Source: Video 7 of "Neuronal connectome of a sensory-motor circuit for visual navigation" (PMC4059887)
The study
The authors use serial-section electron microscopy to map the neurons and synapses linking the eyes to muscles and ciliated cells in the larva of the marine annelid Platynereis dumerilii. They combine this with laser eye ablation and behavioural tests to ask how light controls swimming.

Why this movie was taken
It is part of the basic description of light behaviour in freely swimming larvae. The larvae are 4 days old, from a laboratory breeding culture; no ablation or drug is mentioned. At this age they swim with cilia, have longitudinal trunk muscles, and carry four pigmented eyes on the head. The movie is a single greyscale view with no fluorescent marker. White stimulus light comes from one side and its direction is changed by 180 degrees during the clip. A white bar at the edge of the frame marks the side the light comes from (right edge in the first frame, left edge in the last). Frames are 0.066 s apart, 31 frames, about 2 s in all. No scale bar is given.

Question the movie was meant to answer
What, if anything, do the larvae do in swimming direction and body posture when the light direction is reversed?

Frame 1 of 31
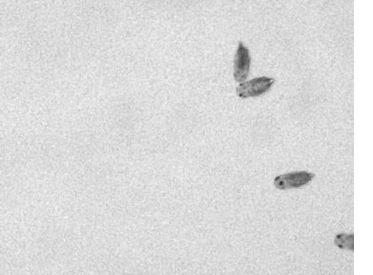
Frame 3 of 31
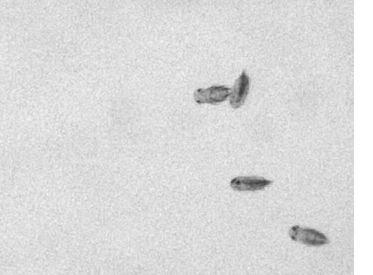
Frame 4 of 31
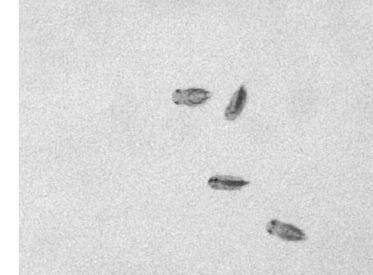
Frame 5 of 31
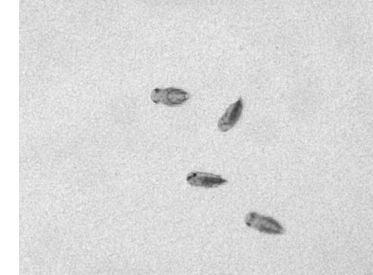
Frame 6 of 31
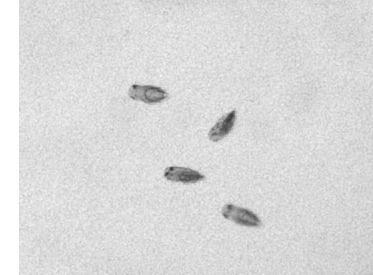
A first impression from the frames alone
The crosswise larva speeds up by roughly 40-50% as its turn reverses under the new light. Seen in the contact sheets (rough centroid estimates): this larva covers about a third of a body length per interval in frames 1-6. It then quickens over frames 7-10 and holds nearly half a body length per interval to frame 14. The aligned larvae move at about half a body length throughout. The rise starts about 0.2-0.3 s after the reversal, as the larva stops turning toward the new source and begins turning back. The notes' picture of constant thrust does not fit this animal. Apparent body length grows only about 10-12%, so levelling out from a tilted path probably explains part of the speed gain, not all. Inference: oblique light may raise ciliary thrust or release a partial brake. The background says the mapped circuit reaches ciliated cells as well as muscles. Alternatives are its overlap with one neighbour while slow and another while accelerating (wake or touch), or a helical path projected onto one plane.

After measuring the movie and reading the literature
One larva speeds up; light not shown responsible
One worm larva of the four tracked through a change in light direction moved about 45% faster on screen within about half a second, but it was already slow before the change, it also straightened and lengthened, and there was no clear repeat, so a light-driven boost of its cilia is not shown.

What would settle this, 3-D speed and ciliary beating, cannot be measured in a single-camera movie, and the one possible repeat test, Video 6, gave no clear repeat in four larvae.

Four-day Platynereis larvae swim by cilia and steer by bending the trunk. Here the light changes side between frames 3 and 4; three tracked larvae are roughly aligned with the beam and one crosses it.

The speed-up is real in that one larva. It moves 13.7 px/frame in frames 1-6 and 20.2 in frames 11-14, +47%; its tail tip gives +45%. None of the three aligned larvae does the same, though they quicken together by about 10%. With that removed, the rise is still about 40% and begins 0.2-0.3 s after the switch. The turn toward the new source stops in frames 6-9 and then reverses, as described.

The proposed cause is not supported. The larva already moved at 14 px/frame before the light changed. While speeding up it lengthened by 10-12% at constant width, at three mask thresholds, and lost a body bend, which fits levelling out from a tilt of about 27-30 degrees. That hides only 11-13% of the speed. The first reader was right that levelling explains part, not all: at nearly equal length (about 40 px) the larva swims at 14.3 in frame 1 and 17 in frame 8. Some 25-35% is left, whose cause is untested: thrust, bend-related drag, a nearby wall or helical path.

Evidence on ordinary variation is mixed. Neighbour B falls from about 23.5 to 18 and recovers in its own turn; C turns with only a small drop; B is also fast while still bent. In Video 6, sustained rises of 1.4-fold or more occur in only 13 of 381 steady-light windows and 2 of 28 near the switch, so such a rise is uncommon but not tied to the switch. Of four sideways larvae there, three did not speed up and one accelerated from rest, starting before the switch.

The paper's figures show bending, trajectories, phototaxis indices and averaged speeds, none within turns. It states that ciliary modulation was not investigated but may contribute. The nearest known result is eyespot light slowing adjacent cilia in young larvae. What remains new is one larva's speed record. Two-camera tracking of many larvae at known beam angles would decide.

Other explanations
1. Light raises thrust or releases a brake (about 15%). For: onset 0.2-0.3 s after the switch; residual beyond tilt; large rises are rare in steady light (13 of 381 windows); motor neurons synapse on ciliary cells. Against: slow before the switch; 1 larva; aligned larvae change about 10%; no clear repeat in 4; cilia not visible.
2. Wall effect or helical path angled away from the body axis (about 20%). The 3 mm cuvette and one camera leave depth unknown; in-plane path-body angle is only 2-8 deg; the out-of-plane angle is untested.
3. Wake or touch (about 5%). Overlaps A in f1-3 and abuts C in f9-10. Against: f2 shows both bodies superposed, probably at different depths (inference); the raw rise starts by f6-7 with C well over a body length away. Not excluded for the late part.
4. Frame timing, flow or tracking (about 5% as main cause). Explains the roughly 10% common rise, not the rest; tail tip agrees.

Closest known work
PMC2781859 (opened, passages) is nearest: review of Platynereis eyespot phototaxis, where light slows adjacent cilia and redirects the helical path. Same: light alters ciliary beat during steering. Differs: young larvae with eyespots, and slowing rather than speeding.
PMC4059887 (opened in part): same movie; proposes but does not test ciliary modulation in turns.
PMC5531833 (opened, passages): 3-day larvae have spontaneous ciliary arrests and serotonin raises beat frequency; no link to beam angle.
PMC6019069 (opened, passages): older larvae steer by trunk muscles; no such speed-up in the passages.
PMC11412693 (abstract only): pressure speeds up head cilia.
Left as new: only the within-turn speed record of one 4-day larva, cause unknown.

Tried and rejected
Foreshortening as sole cause: rejected (needs 48 deg and a 32 px body). Contact-sheet offset from the white bar: rejected by full-frame coordinates and tail tip. Turn rate: rejected, it turns about as fast in f11-14 at full speed. Curvature of f3 and the length at f9 are unusable because the neighbour had to be cut away; f1 is approximate. Speed-length r=0.98 and speed-|curvature| r=-0.94 rest on 8 frames of one larva drifting together, so are not proof; the same correlations are weaker in B (0.54, -0.60) and C (0.31, -0.59). Video 6: aligned larvae (10) show the expected dip at their turn, minimum 0.45 of prior speed against 0.91 at control times, so the measure can see changes. Raw max/min swings of 1.45x or more, 47% of windows near the switch against 17% in steady light, include slow-downs and turns. The stricter count of rises gives 2 of 28 windows around the switch and 13 of 381 in steady light: too few to support or refute a light effect.

